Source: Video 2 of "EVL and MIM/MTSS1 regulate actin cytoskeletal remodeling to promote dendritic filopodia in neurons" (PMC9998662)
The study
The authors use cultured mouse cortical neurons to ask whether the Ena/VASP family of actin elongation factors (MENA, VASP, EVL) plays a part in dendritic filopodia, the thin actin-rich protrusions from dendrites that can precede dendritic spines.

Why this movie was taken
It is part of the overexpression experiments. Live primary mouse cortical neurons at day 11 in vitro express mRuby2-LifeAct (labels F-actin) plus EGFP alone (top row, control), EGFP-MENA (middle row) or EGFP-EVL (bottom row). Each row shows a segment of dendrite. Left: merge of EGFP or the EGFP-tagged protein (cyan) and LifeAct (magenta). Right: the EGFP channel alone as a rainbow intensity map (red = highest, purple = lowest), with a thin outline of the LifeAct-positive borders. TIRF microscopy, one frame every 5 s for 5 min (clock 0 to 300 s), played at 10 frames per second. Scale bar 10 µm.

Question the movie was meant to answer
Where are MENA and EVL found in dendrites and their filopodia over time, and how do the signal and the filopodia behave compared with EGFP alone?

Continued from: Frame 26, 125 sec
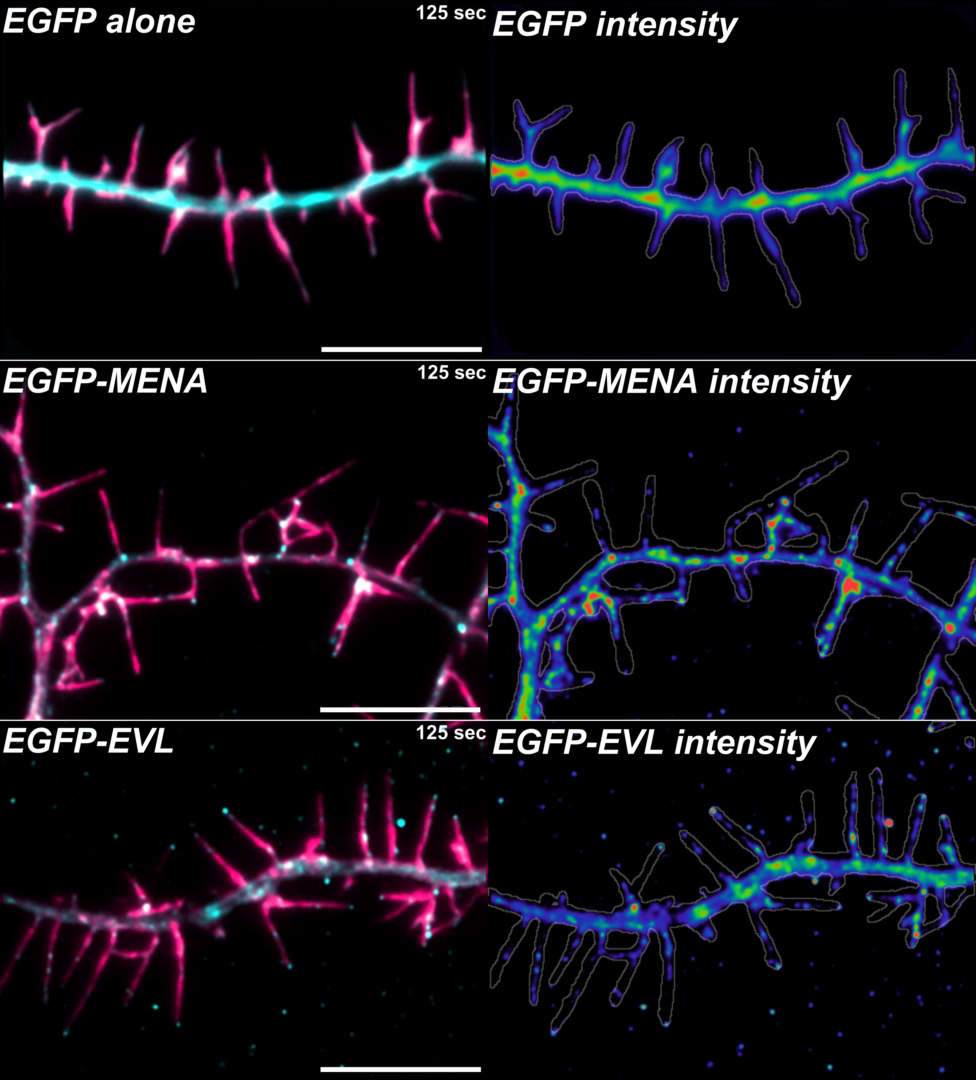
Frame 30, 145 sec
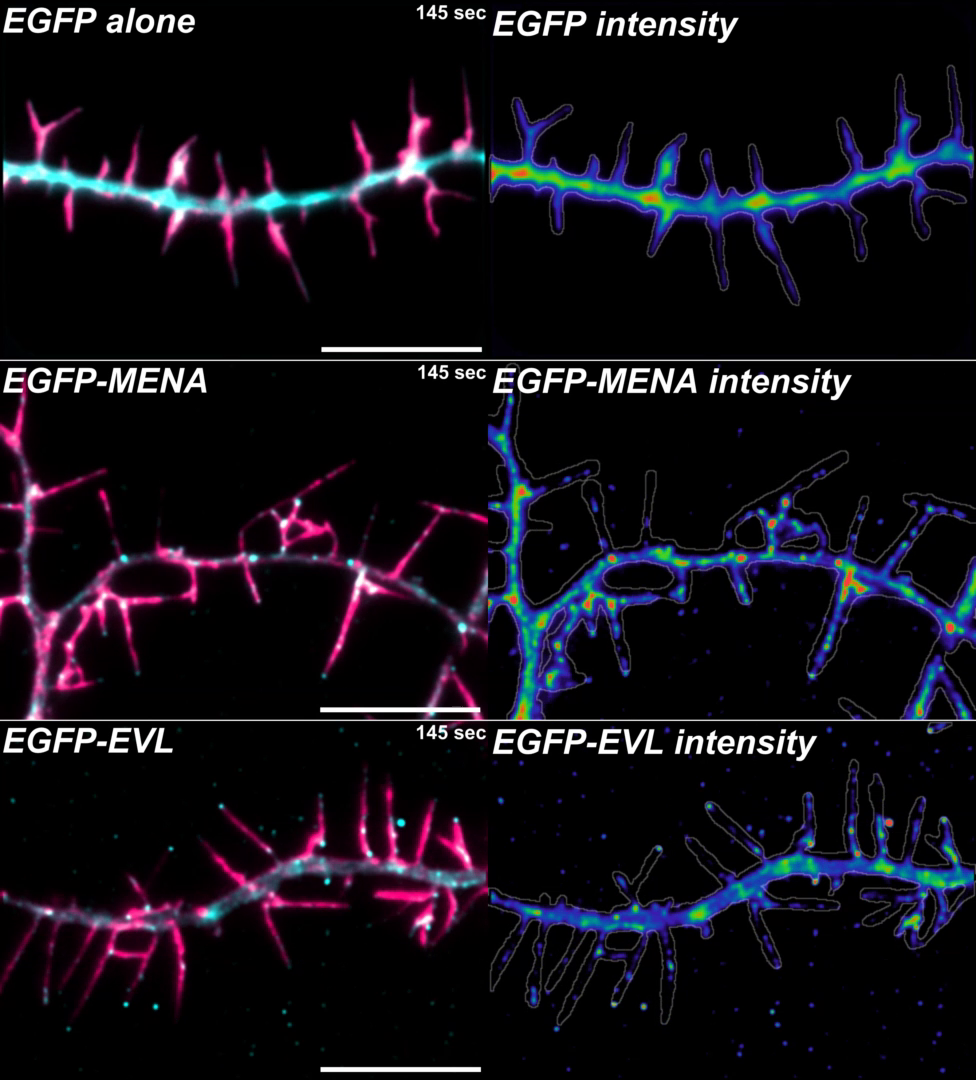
The clearest growth here comes from the long downward MENA filopodium. Its broad, partly split outer portion draws back into one bundle by 135 s, so the earlier widening was transient. The bundle reaches about 1.4 µm farther between 130 and 145 s, near 6 µm/min. The bright MENA cluster at its end at 130 to 135 s does not ride forward: it stays about 5 µm from the base while a new outer segment grows past it, carrying a smaller tip spot at 145 s. Barbed-end elongation with newly bound MENA fits, although straightening of folded filaments probably contributes. From the MENA-rich hub on the left, a stub present by about 130 s extends roughly 1 µm by 145 s with MENA at its end. The sideways link nearby thins and briefly gaps at 140 s.

EVL stays at the upward-slanting tip with almost no growth. The downward EVL filopodium that had been lengthening stops at 135 s, loses its tip spot at 140 to 145 s and shortens by roughly 0.6 µm. The stout upright one throws out a thick side prong near its base by 130 s, with EVL on its end, which folds back toward the parent by 145 s. The branched cluster again pulls partly inward.

In the control, two filopodial bases swell and EGFP fills them smoothly, consistent with added volume rather than binding.

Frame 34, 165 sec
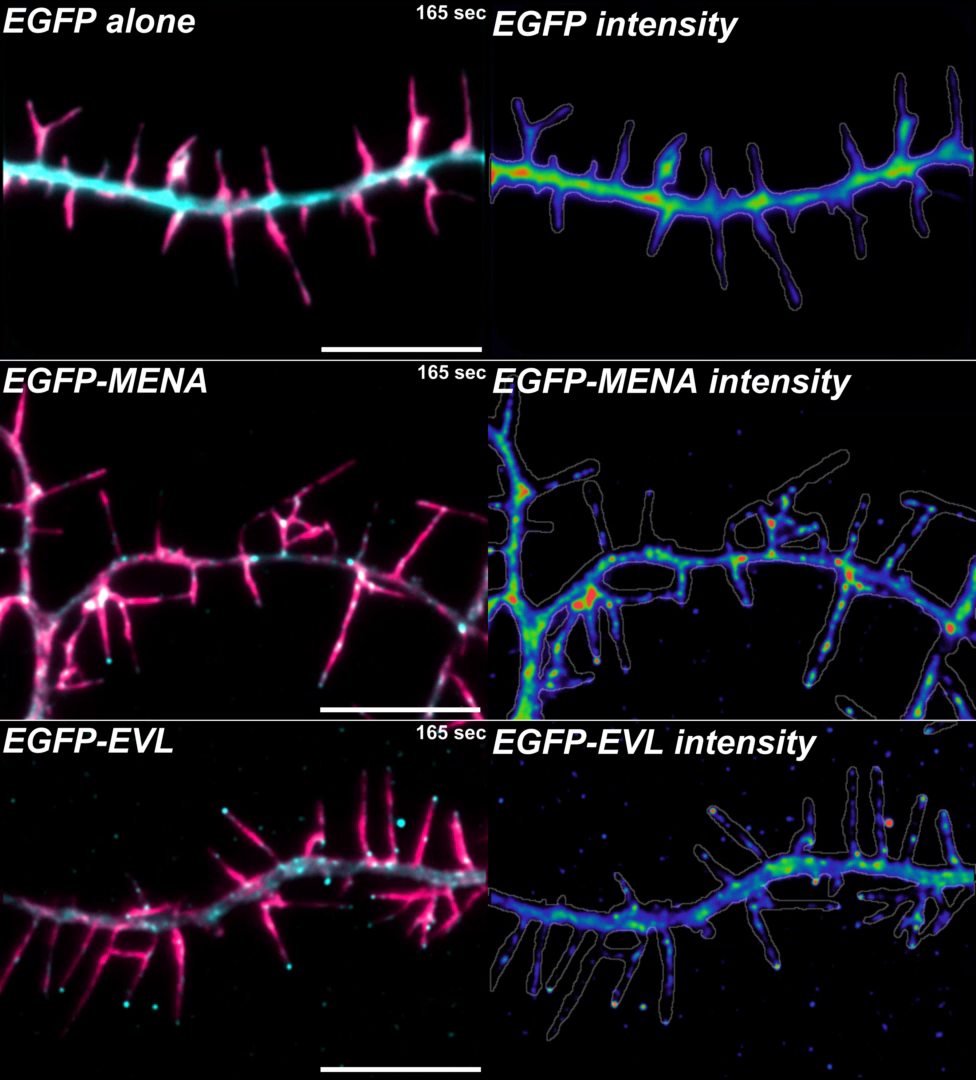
MENA now marks the growing end of a new filopodium. The protrusion from the MENA-rich hub adds roughly 1.7 µm in 20 s, a fairly steady 5 µm/min. Its tip MENA is modest while it grows and bright by 165 s, as MENA and F-actin build up at its base. Tip assembly fed from an actin-rich base is plausible, and such steady advance fits polymerization better than sudden entry into the TIRF field. The long downward MENA filopodium gains only another 0.5 µm or so, with bright tip MENA at 150 to 160 s that dims by 165 s, while its older cluster stays where it was along the bundle.

At the upward-slanting tip, EVL vanishes at 150 s and returns by 155 s without lasting growth. EVL is back on the downward filopodium's tip by 150 s at a steady length. In the sideways EVL filopodium, F-actin fades over the outer 3 µm or so between 150 and 160 s, yet a spot of EVL remains where its tip had been. That end may be anchored while actin thins behind it, or the spot may be stuck to the substrate. The branched cluster splays again.

In the control, the longest filopodium thins near its base and broadens at its tip, with EGFP following the volume.

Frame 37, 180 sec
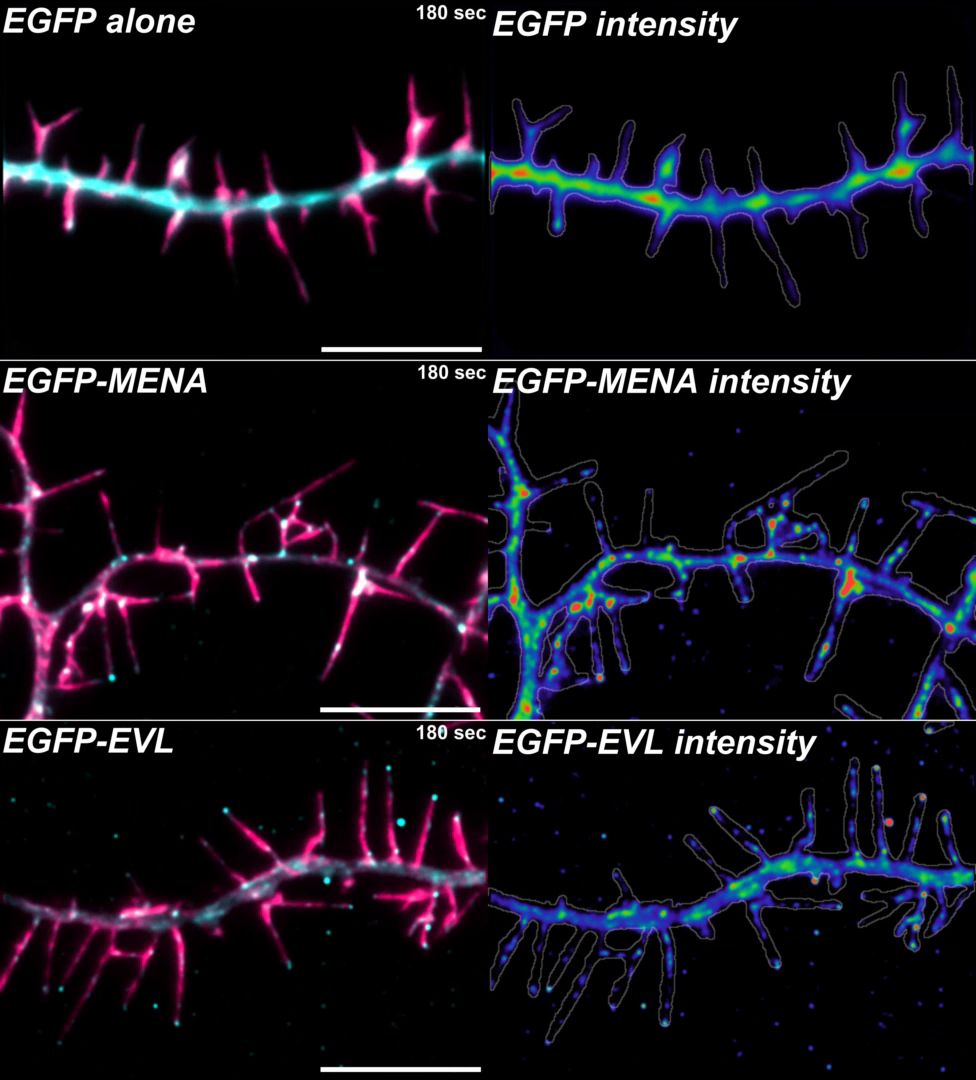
MENA stays with the growing end of the new filopodium from the MENA-rich hub. That filopodium gains roughly another 1 µm; its tip MENA dims at 170 s and then returns brightly by 180 s, so occupancy fluctuates even during outgrowth. The hub's MENA breaks into separate foci, probably at the roots of individual filopodia. The sideways link thins and appears to part by 180 s, so that actin connection was not stable.

MENA and F-actin build up at the base of the long downward filopodium, which turns from growth to slight shortening, about 0.4 µm. MENA leaves its tip, and a punctum brightens about 2 µm back, where its older cluster had stood.

One upright EVL tip gains EVL without clear extension. Another upward tip loses EVL at 175 s and regains it by 180 s at the same length, again suggesting exchange on a standing filopodium.

A control filopodium swells at its tip and EGFP brightens there. Added volume can therefore mimic tip enrichment, although the compact MENA and EVL spots lack such obvious swelling.

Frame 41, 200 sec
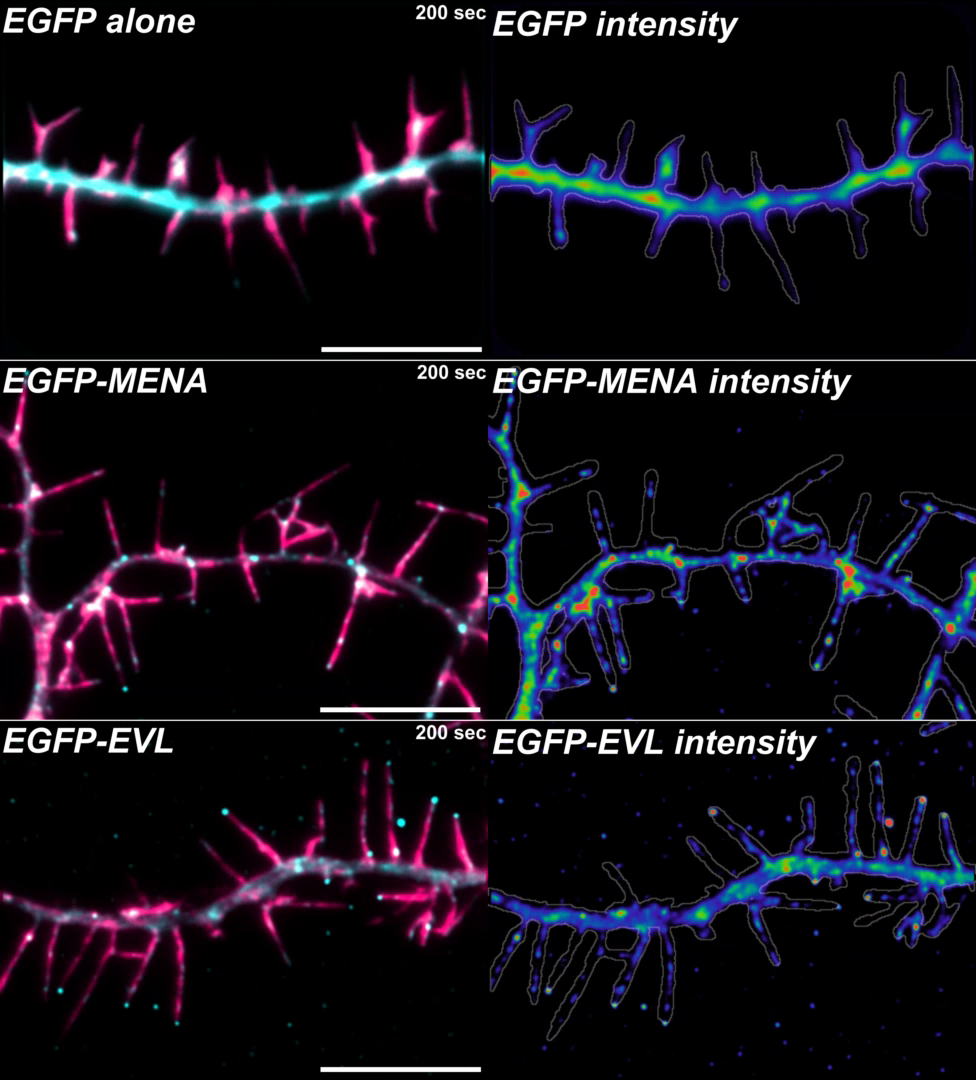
The new filopodium from the MENA-rich hub finishes its growth burst: it adds about 0.8 µm by 190 s, then stalls with MENA still at its tip. Tip MENA therefore outlasts growth here, while the separate foci at the hub draw together again. An upward MENA filopodium also looks longer, by roughly 1 µm, with a spot just behind its end. The long downward one, by contrast, shortens by about 0.6 µm as MENA returns to its tip around 195 s, while MENA and F-actin spread sideways at its base. Actin loss or rearward flow probably exceeds tip assembly there.

EVL dims around 195 s at the upward-slanting tip and an upright tip, then brightens at both by 200 s with their lengths unchanged. A stout upright tip keeps its EVL through 195 s, so a row-wide focus change is unlikely and exchange is the better reading.

In the control, the short downward filopodium with the swollen, EGFP-filled tip lengthens by about 0.7 µm by 200 s. It does so as the row loses sharpness, so filopodial growth needs no added MENA or EVL. On another downward filopodium, LifeAct fades over the outer part, leaving a faint EGFP spot, but softer focus could explain that.

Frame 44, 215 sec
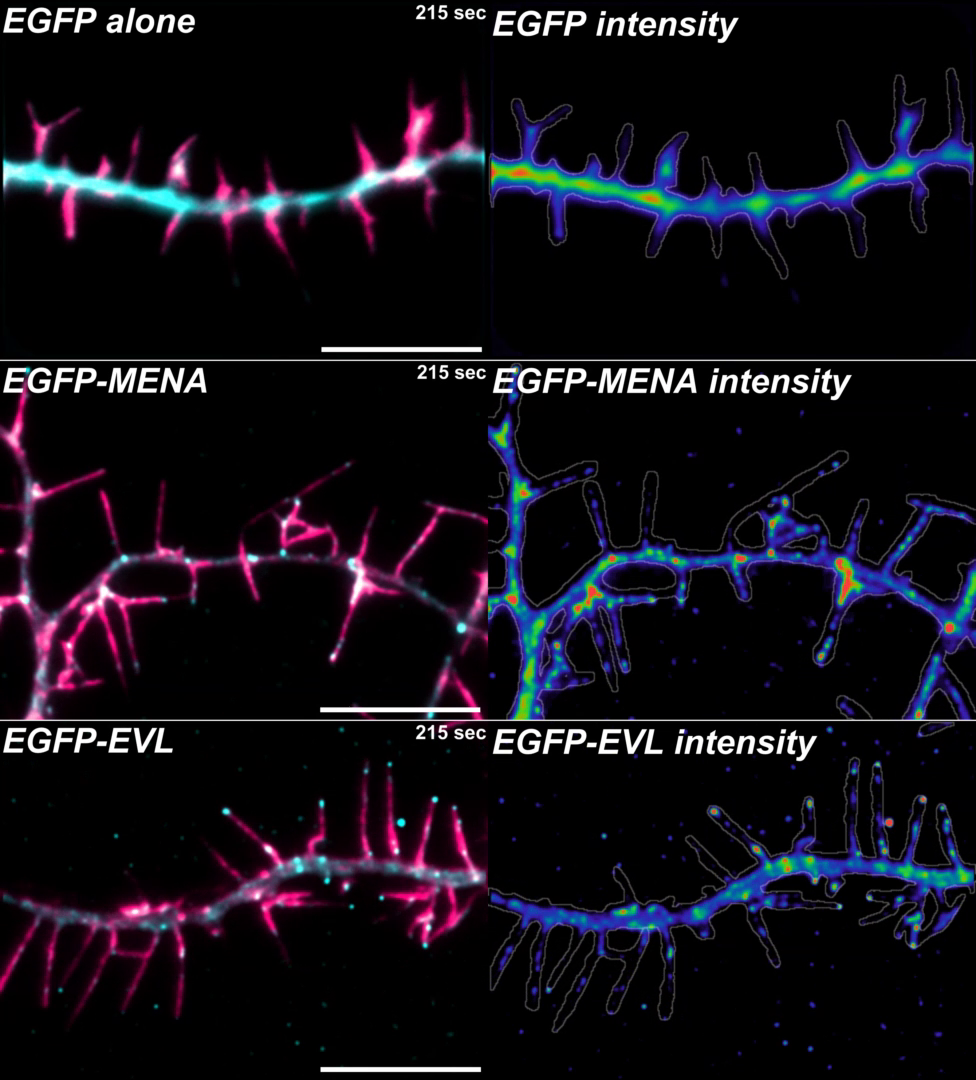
F-actin and tip proteins change on separate schedules in these filopodia. In the MENA cell, the sideways filopodium that had parted from its neighbour reaches toward it again, joined by a faint LifeAct strand at 215 s, with MENA at its leading end and on the neighbour near the contact; the link can apparently be remade. The new filopodium from the hub loses its tip MENA at 205 s, regains it brightly at 210 s and loses it again by 215 s, when its outer LifeAct is too faint to fix its length. The long downward filopodium concentrates MENA at its tip while shortening by about 0.5 µm, so tip MENA again accompanies withdrawal.

EVL appears at one upright tip by 215 s and at two taller ones, again without clear extension, while the upward-slanting filopodium gains a focus near its base. A thick actin prong also pushes out about 1 µm beside the sideways EVL filopodium, mostly between 205 and 210 s, with no obvious EVL spot at its end.

In the control, LifeAct drops out over the outer 2 µm or so of two downward filopodia between 210 and 215 s. Other thin filopodia in the row dim and blur at the same moment, so a focus or TIRF change is likelier than actin loss.

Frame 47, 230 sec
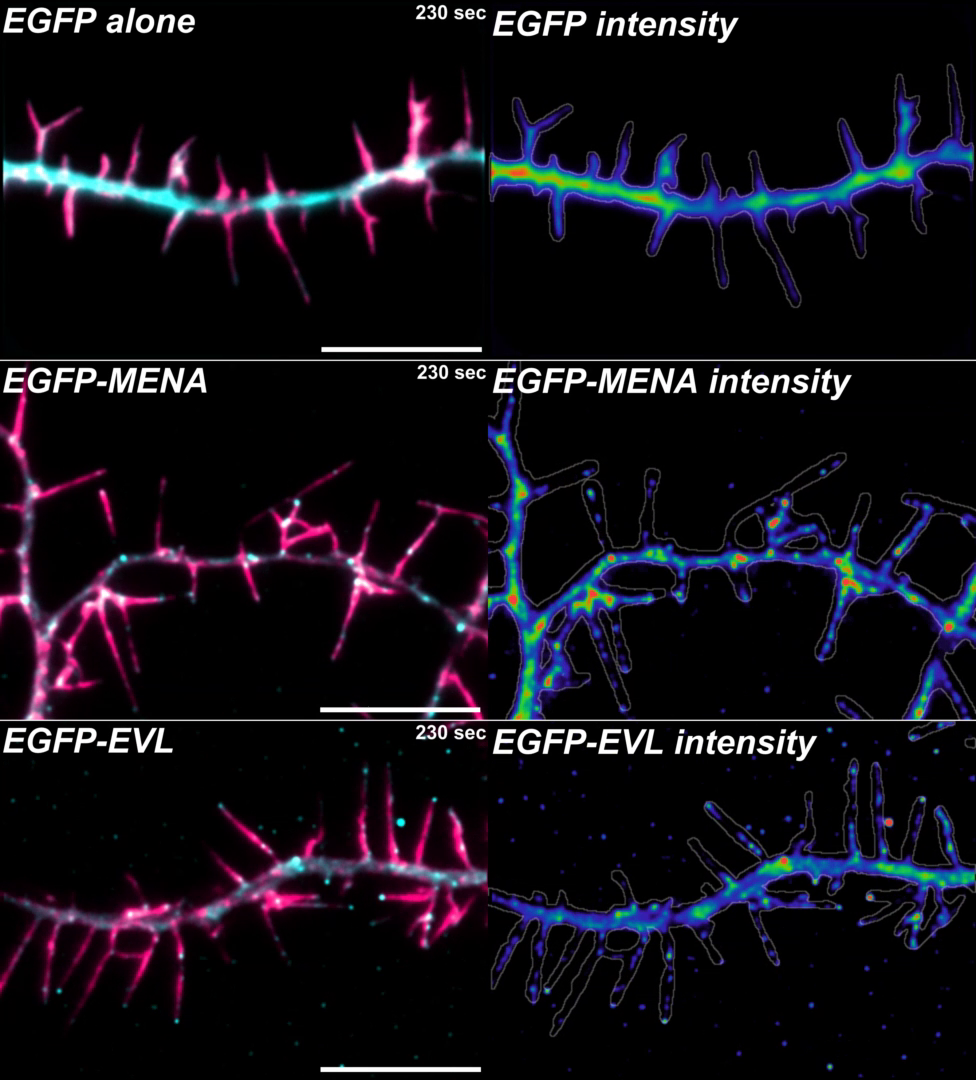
Protein exchange at standing tips continues while a few filopodia still move. EVL leaves the upward-slanting tip by 220 s, returns brightly at 225 s and is dim again at 230 s, while length changes by only about 0.2 µm. Two neighbouring upright tips keep EVL through 220 s, so a field-wide focus change cannot explain that loss. A downward EVL filopodium regains its tip spot at 225 s and then lengthens by about 0.3 µm. A sideways filopodium in the branched cluster fills with LifeAct up to a bright end spot of EVL; a faint speck was already there, so recruitment is less certain.

In the MENA cell, the new filopodium from the hub extends again, about 0.8 µm past its earlier reach by 225 s, with only faint tip MENA. The tip spot on the long downward filopodium is gone by 225 s while a punctum roughly 1 µm behind is brighter. A punctum lay near there at 220 s, so this looks like separate sites emptying and filling, at steady length. The sideways contact fills by 220 s but has parted again by 230 s.

In the control, both downward filopodia regain about 2 µm at 220 to 225 s as the whole row sharpens, as a return to focus would do.

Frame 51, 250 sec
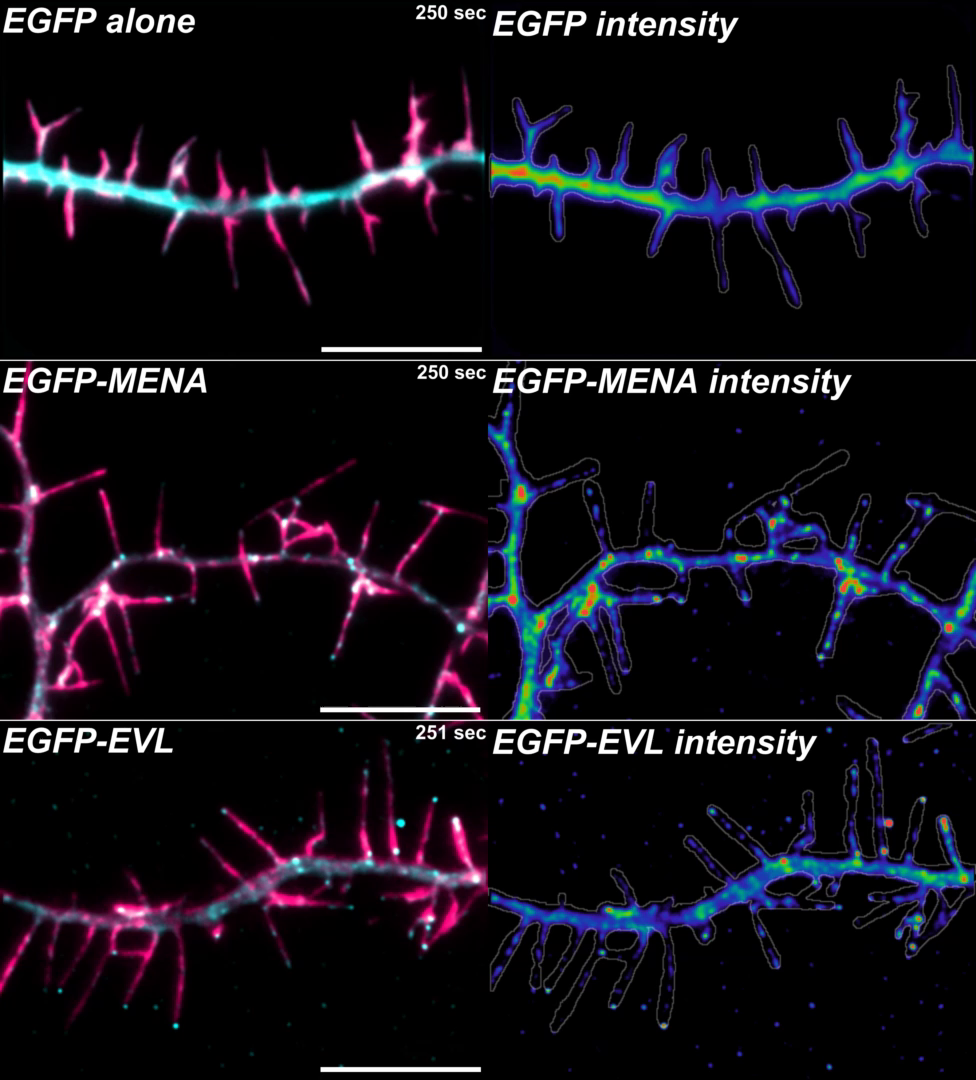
EVL now shows both behaviours in one cell: it accompanies growth in one filopodium and exchanges at standing tips in others. One of the tall upright EVL filopodia gains roughly 1.6 µm over 20 s, about 5 µm/min, with a spot at its tip around 235 to 240 s that is faint by 250 s. That fits EVL-assisted barbed-end elongation, although a tip settling into the TIRF field could contribute. At the upward-slanting tip, EVL brightens at 240 to 245 s and then dims with length unchanged. The stout upright filopodium beside the branched cluster instead broadens at its end as EVL and LifeAct rise together, so added volume or more actin could explain part of that signal.

In the MENA cell, the long downward filopodium regains tip MENA without growing. The new filopodium from the hub, with no bright tip MENA, reverses after 245 s and loses about 0.8 µm by 250 s. A thin LifeAct bridge re-forms between the hub's sideways filopodium and its neighbour by 250 s, with MENA near the junction, so this contact is intermittent.

Control filopodia hardly change, and EGFP stays smooth.

